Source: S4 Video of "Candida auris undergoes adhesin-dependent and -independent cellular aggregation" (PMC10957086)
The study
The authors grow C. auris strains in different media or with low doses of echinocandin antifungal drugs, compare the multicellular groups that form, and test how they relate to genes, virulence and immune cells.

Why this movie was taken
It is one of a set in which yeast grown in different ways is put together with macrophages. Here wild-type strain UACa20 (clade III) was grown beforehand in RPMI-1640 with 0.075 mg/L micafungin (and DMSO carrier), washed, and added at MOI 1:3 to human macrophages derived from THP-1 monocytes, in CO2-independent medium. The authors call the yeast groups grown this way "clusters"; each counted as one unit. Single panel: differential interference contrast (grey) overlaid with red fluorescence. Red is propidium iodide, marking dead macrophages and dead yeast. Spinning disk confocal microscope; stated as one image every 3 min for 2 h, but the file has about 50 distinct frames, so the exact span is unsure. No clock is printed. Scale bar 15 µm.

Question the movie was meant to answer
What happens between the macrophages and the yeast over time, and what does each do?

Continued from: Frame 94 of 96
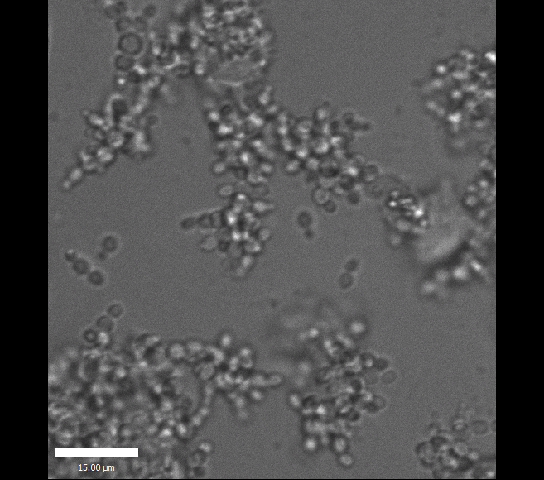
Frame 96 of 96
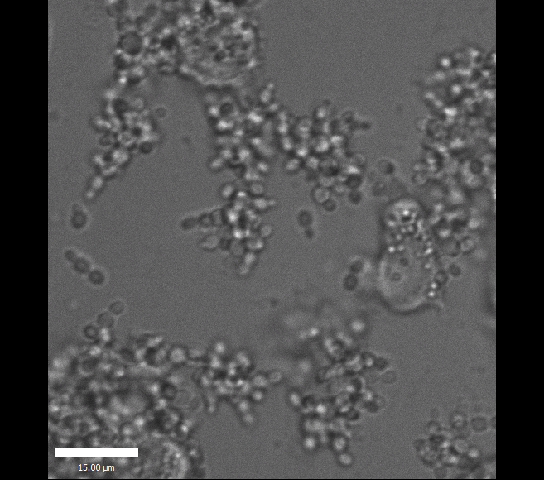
The hunting macrophage has again swapped spreading for contraction. It withdrew its angular sheet from the yeast and drew into a body about 20 µm long, led by a smooth lobe about 10 µm wide heading away from its granules. Two dark bodies under 2 µm wide sit in that granule-free lobe, probably nucleoli, which supports the nucleus reading. The yeast the sheet had touched now sit closer to the clusters above, perhaps dragged there by the retracting edge. A few cells border the lobe, none clearly enclosed.

The neighbour flattened, with concave edges suggesting tension, and the cluster below it compacted. One small free yeast group apparently drifted several micrometres with no macrophage touching it, so drift also redistributes loose yeast.

The movie ends with macrophages mobile, probably able to bind and pull clusters, but without a clear complete engulfment. Size, branching and linkage probably frustrate uptake, though crowding could hide swallowed single yeast. The tracked macrophages still change shape and move, which argues for survival better than their unstained nuclei do, because yeast stained at the start have also lost all visible propidium iodide.

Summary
THP-1 macrophages bind and pull *C. auris* clusters but never clearly enclose one. The file holds 50 distinct images, so each file frame averages 1.3–1.5 min (span uncertain). By frame 12 (about 15 min), one macrophage had spread over several clusters. The solitary cell moved onto a cluster and by frame 35 (45–55 min) hauled it back. The hunter alternated thin, probably actin-driven sheets with smooth lobes, probably pushed by cortical contraction. It pressed against the solitary cell without fusing (frame 45, about 1 h), then returned to the pile. Its identity through that crowding is likely, not certain. From frame 74 (1.5–2 h) it crawled away, briefly stretched one cluster (frame 76), pulled another (frame 80), released it (frame 88) and reached further yeast by the end (2–2.5 h).

Yeast became much more abundant, which my earlier notes missed. Budding clearly contributed: two free groups that no macrophage touched added buds in place and grew about 1.8–2-fold in visible area by frames 61–63. Clusters also arrived or settled, so not all pile growth reflects gathering by macrophages. The yeast probably resist uptake because branched, linked groups offer no small particle to seal around.

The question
The movie answers partly. It shows macrophages reaching, contacting, hauling and releasing clusters (frames 12, 35, 80, 88), with branches exposed throughout. Attachment is well supported where yeast follow a moving cell while free clusters stay still. Yeast do not visibly flee or pierce macrophages; they remain grouped and bud. The few stained yeast were mostly stained at the start, so killing by macrophages is not shown. No macrophage shows nuclear propidium iodide, but the stain also faded from those yeast, was gone from them by frame 43, and was undetectable anywhere after frame 63. Early lysis is therefore not evident; later, continued movement of the tracked cells is the better sign of life. Crowding and a single focal plane could hide swallowed single yeast.

In the companion movie of untreated yeast from the same medium (S1), a macrophage took in groups of about five cells within two or three images. These macrophages can thus engulf small groups, but group size and drug history differ together, and each is one movie. Poor uptake cannot yet be assigned to clustering alone or to micafungin's effect on the wall.

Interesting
1. Clusters keep growing as clusters after micafungin is washed out. The free group and the corner cluster gain attached buds (frames 1–63), before the former meets the pile. Echinocandins induce aggregates in *C. auris* in RPMI, attributed to failed separation after division [PMC8073555]. Residual drug or lasting wall changes could maintain cohesion here. Confidence is high for growth, low for mechanism. Track wall-labelled yeast in 3D without macrophages, with longer washout.

2. A smooth lobe often leads the granules (frames 45, 88, 96), and at 96 probably holds the nucleus. The order is not fixed: granules led at 37 and 41. Contractile pressure may drive the lobes when adhesions fail to become phagocytic cups; confined THP-1 monocytes also move by blebs with rear myosin contraction [PMC11068741]. Confidence is moderate for the arrangement, low for the cause. Image DNA, F-actin and myosin II, and inhibit ROCK or Arp2/3.

3. Macrophage traction may break clusters into smaller units and so spread yeast. A straight chain gave way to two groups (frame 65), a branch separated from its tip yeast (frames 88–94), and small chains lie free at the end. Confidence is low, because touching groups, budding and drift could explain it. Mix differently labelled clusters and compare fragment counts with and without macrophages, and with myosin blocked.

